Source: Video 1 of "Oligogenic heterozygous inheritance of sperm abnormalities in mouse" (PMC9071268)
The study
The authors cross mouse lines carrying truncating mutations in Cfap43, Cfap44, Armc2 and Ccdc146, genes linked to multiple morphological anomalies of the sperm flagellum, to obtain males with one to four heterozygous mutations. They compare fertility, sperm shape and sperm motility with wild-type males.

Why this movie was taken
It is the wild-type recording in a set of five, the others coming from mice with one to four heterozygous mutations. Living sperm from the caudae epididymides of a 10-12 week old male swam out in M2 medium, then were placed in a 100 µm deep Leja chamber at 37 °C and recorded with a computer-assisted sperm analysis (CASA) device. Single greyscale panel, bright sperm on a dark background; no fluorescent marker is described. The blue rectangle is not explained. The methods give 60 Hz and 45 frames per acquisition, but this file has 19 frames, so its real timing is uncertain. No scale bar or clock.

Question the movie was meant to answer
How do sperm in this sample move, if at all, and how do individual cells differ in their movement?

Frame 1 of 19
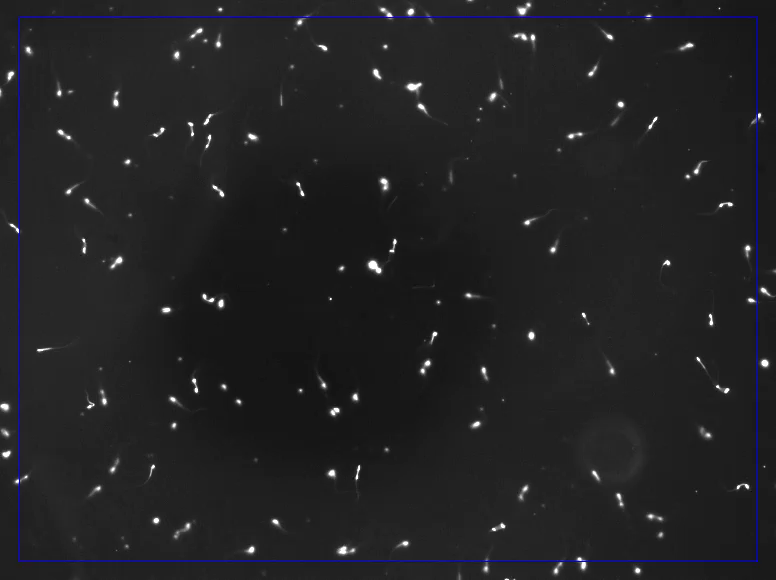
These are mature wild-type mouse sperm, each a hooked head carrying the DNA and a long flagellum that pushes it. Dyneins along the flagellum's axoneme burn ATP to slide neighbouring microtubule doublets, and because this sliding is restrained and switched from side to side, it becomes a bending wave. ATP comes from midpiece mitochondria and from glycolysis further along the tail. Sperm stored in the cauda are held quiet, and release into medium such as M2 normally starts vigorous beating. In other work, loss of both copies of Cfap43, Cfap44, Armc2 or Ccdc146 deforms the flagellum and cripples swimming; this recording gives the baseline for asking whether single-copy losses add up.

Here roughly a hundred sperm lie dispersed and pointing in all directions, with no obvious shared heading. Heads scatter most light, while tails are faint or lost, so flagellar length cannot be judged. Many cells show a second bright spot close to the head, probably a bent midpiece or a retained cytoplasmic droplet. Some flagella are nearly straight and others curved or hooked, as expected if cells were caught at different beat phases, but immotile cells can also be bent. Blurred cells probably lie at other depths. One frame cannot show who is swimming.

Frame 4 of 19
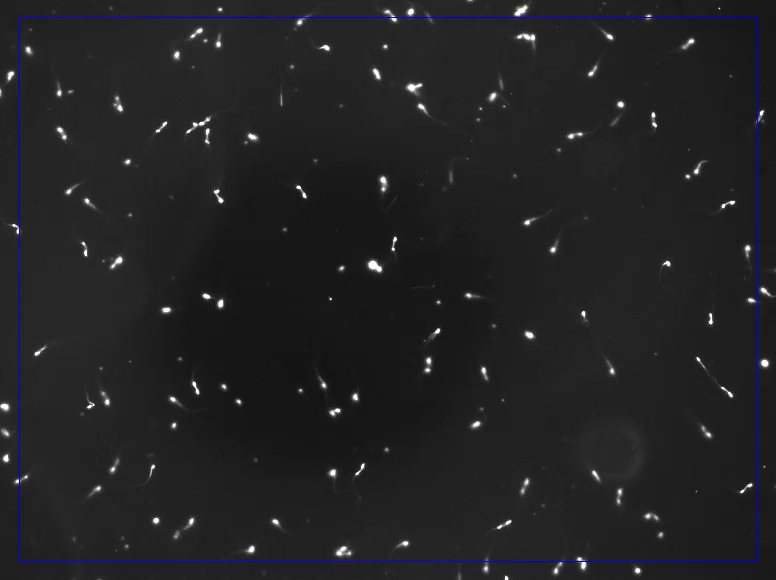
Part of this population is beating: in these sperm the proximal flagellum bends one way, straightens or swings to another angle, and turns the head with it. Among the cluster in the upper left, several cells change curvature at almost every frame; one goes from a shallow arc through a tight hook to nearly straight. Such bend changes are expected when dynein activity alternates between opposite sides of the axoneme. Net advance is small, about a head length or less, so these frames separate beating from non-beating cells but not yet progressive from non-progressive ones.

Many neighbours hold the same position and shape, including some with strongly curved tails, so curvature alone does not mark a live beat. They may be dead, quiescent or stuck to the glass. In beaters, the second bright spot swings relative to the head, which places it on the flagellum and fits a midpiece segment or an attached droplet.

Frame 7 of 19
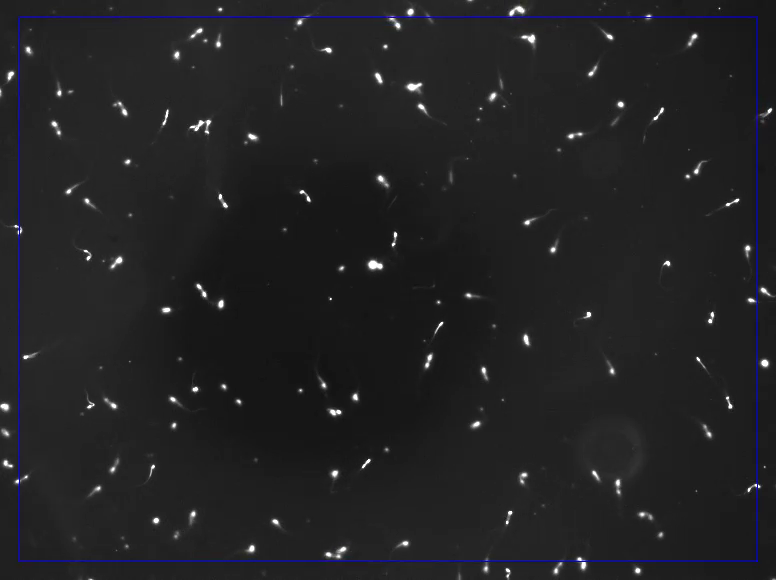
Most of the beating population now converts its beat into travel, though at different rates. The sperm near the left edge moves head-first by one to two head lengths, its tail trailing as it bends and straightens; another, beside the upper-left cluster, goes from bent to nearly straight while shifting forward by more than a head length. With viscosity dominating at this scale, a sperm cannot coast, so advance requires bends that travel down the flagellum and push fluid backward.

Strong turning does not prevent this. Left of centre, a pair-spotted sperm reorients by tens of degrees at nearly every frame, yet it also shifts by about a head length. In the cluster, cells overlap because their paths meet: one heads up past another that is heading the opposite way, so their contact need not mean adhesion. A few beaters do hold station. Right of centre, a sperm whose tail pointed one way swings round and then keeps a hooked tail with little advance, as a cell weakly attached by its head might. Many sperm remain still. The bends change too much between frames to follow a wave or count beats.

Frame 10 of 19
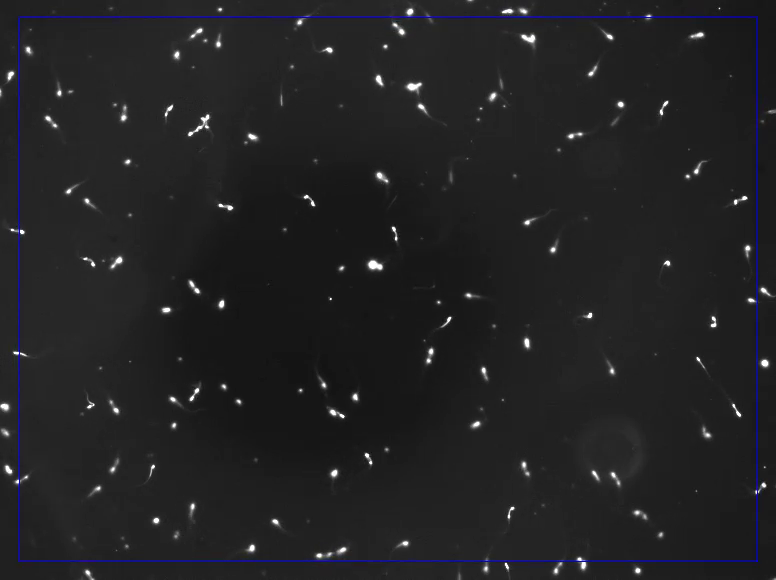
Net progress now continues in many sperm, and they travel in different directions while neighbours stay fixed, so each is driven by its own flagellum rather than carried by flow. The left-edge cell gains about another head length head-first. One near the right margin hooks, then straightens as it advances, and the reorienting pair-spotted cell left of centre has again shifted by about a head length, so it is not simply swinging in place.

Just above that cell, another sperm flips between two orientations on successive frames and still gains close to a head length. That fits reversing bends which yaw the head while the tail pushes it forward. Sampling this sparse cannot give its beat frequency.

Near the lower left, a sperm changes from one bright spot with an upright tail to an elongated, two-spotted form tilted the other way. Both spots were visible on it a few frames earlier, so it probably swung or rolled through a view in which head and midpiece overlapped. Non-beating cells remain unchanged, including curved ones, which favours death, quiescence or adhesion over a brief pause.

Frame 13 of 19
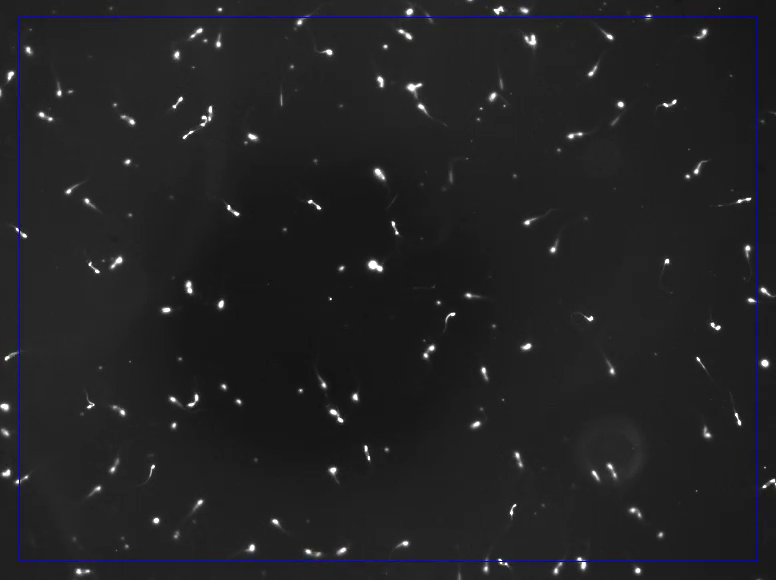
Yawing and travel are clearly compatible in the same sperm. The cell left of centre that flipped between two orientations still alternates at every frame while gaining another head length with its tail trailing. Its flagellum probably bends the head side to side while waves moving down the tail push it forward. The pair-spotted cell below it swings through larger angles and gains somewhat less, under a head length, so more of its work goes into turning.

Two sperm at the left edge move in opposite directions, one slowly inward and one out of the field, which again argues against flow. One sperm beside the upper-left cluster moves off by nearly two head lengths. Within the cluster, one cell has drawn its head and midpiece clear of the others and heads away, only its tail still overlapping them, while the other two continue the opposite way side by side. They are crossing rather than bound together. Near the lower edge, a reshaping sperm pulls away from a fixed neighbour.

Many non-beating cells stay unchanged, so motile and immotile sperm coexist even in this wild-type sample.

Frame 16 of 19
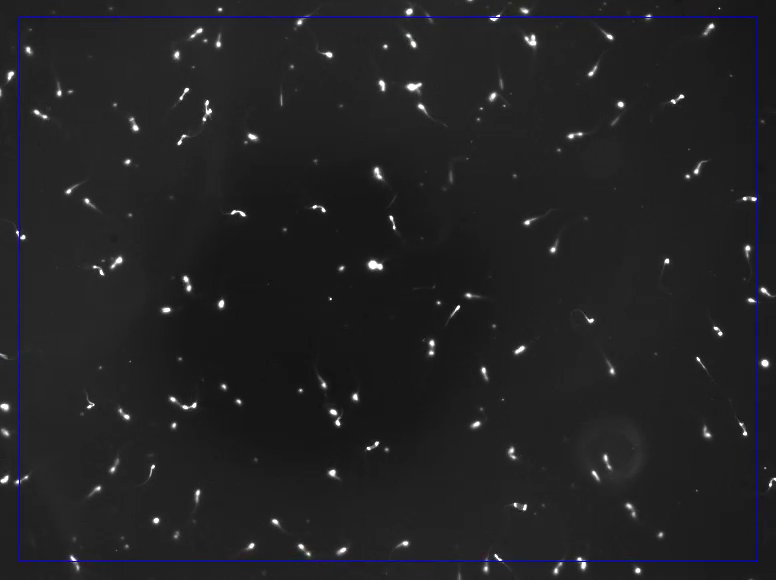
The beating sperm bend between the head and the second bright spot, so that segment is probably flexible midpiece, with the spot perhaps a droplet farther along the flagellum. The yawing cell left of centre alternates between a straighter form and an arch while continuing to edge forward with its tail trailing. Its neighbour toward the centre also bends into an arch and advances by the same amount, nearly a head length. Such recurring bends fit alternating dynein activity, although the sparse sampling still hides the true rhythm.

The same motor output has different results. A sperm right of centre unbends its hooked front and gains roughly a head length head-first; another near the right margin advances similarly, and the outward-moving left-edge cell has almost left the field. The pair-spotted cell below the yawing one swings by tens of degrees and back, gaining only a little over half a head length. The hooked sperm farther right hardly moves; it keeps its curved tail and slowly turns about its head, as a cell attached there would. In the upper-left cluster, one cell moves on with open fluid behind its midpiece, while the other two still overlap. The immotile population remains unchanged.

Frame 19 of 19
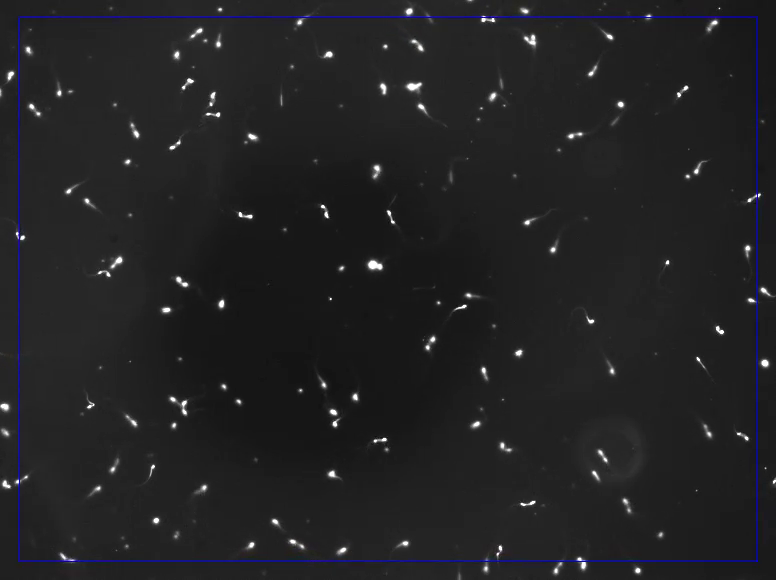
The motile sperm keep combining flagellar bending with travel, and the upper-left cluster comes apart. Two cells that overlapped there resolve into separate bodies, while the third keeps moving away from them in the opposite direction, so none of the three is stuck or tangled; crossing paths explain their contact.

The yawing cell left of centre shows its arch on every second frame and still gains ground. That repeat fits a regular reversing beat, but it also questions the timing: at 60 Hz it would mean at least 30 beats per second, whereas free-swimming mouse sperm in other work beat at about 3-9 Hz (PMC4354980). The frames are therefore probably spaced more widely. The pair-spotted cell below it turns sharply once, then largely keeps its new angle and moves on by nearly a head length. The hooked sperm right of centre goes on turning about a nearly fixed head. The outward-moving left-edge sperm has swum out, leaving only its faint tail.

Fixed cells remain unchanged. About 45 of 105 cells move in this wild-type field, spanning turning and advancing sperm, so a mutation's effect would be judged by shifts in proportions and swimming quality, not by the mere presence of immotile cells.

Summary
Mature sperm swim by bending the flagellum. Dyneins slide axonemal microtubules, activity switches between sides, and bends passing down the tail push fluid backward. Here, scattered sperm (frame 1) differ in how they use this motor. By frame 4 some bend their proximal flagellum and swing the head while many neighbours stay rigid. In frames 4–10 swimmers advance in different directions past fixed cells, which argues against flow. By frames 16–19 most beaters have gained several head lengths, one has left at the left edge, and three cells that crossed in the upper-left cluster have gone their separate ways.

Strong turning did not prevent progress: the pair-spotted cell left of centre moves steadily away from its fixed neighbour between frames 1 and 19, and the yawing cell and its arching neighbour gain about five head lengths each. At 60 Hz the file would last about 0.3 s, but the yawing cell reverses at almost every frame, implying at least 30 beats per second. Mouse sperm in other work beat at about 3–9 Hz (PMC4354980), so the frames are probably more widely spaced and the file longer.

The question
Largely answered for this field. About 45 of 105 cells (43%) move, and at least 32 of them travel two head lengths or more, most with side-to-side yaw; a minority beat or turn with little net travel, and the rest do not move. Comparing frames 1, 7, 10, 16 and 19 shows progression best: the yawing cell left of centre, a sperm just right of centre and one near the lower right all advance, the fastest by about eight head lengths. A hooked sperm farther right shifts by only about one, turning about its head (frames 5–19). Fixed cells hold position throughout. Absolute speeds, beat frequency and stable motility classes cannot be given, because scale and timing are missing, tails are faint and tracks are short. By the same measure, roughly 13–25% of cells move in the four companion recordings from heterozygous mice. One field each cannot separate mutation from sample differences.

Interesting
1. Immobile cells coexist with vigorous swimmers in the same medium. They could be dead, quiescent or stuck to glass. I am confident they stay still, but not why. A viability dye, bicarbonate or cAMP stimulation, and non-stick chambers would separate these.

2. A second bright spot behind the head goes with movement: about 60–75% of moving cells show one, against about 15% of fixed cells. It could be a cytoplasmic droplet or a bent midpiece scattering light. Droplets commonly sit along the mouse midpiece and at its end, and epididymal sperm lacking them are generally immotile (PMC3796460), so a droplet is plausible. The association is clear in this field, but the spot's identity is a guess. High-magnification phase imaging with a mitochondrial dye, scored against tracks, would test it.

3. Some sperm move but hardly advance, notably the hooked cell right of centre, which turns slowly with a persistently curved tail. Loosely attached mouse sperm can rotate about the base of the head (PMC4354980), so it may be tethered; bends too asymmetric to drive progress are the alternative. Turning in place is fairly clear; its cause is a guess. Longer high-speed tail tracing in coated and uncoated chambers would distinguish them.

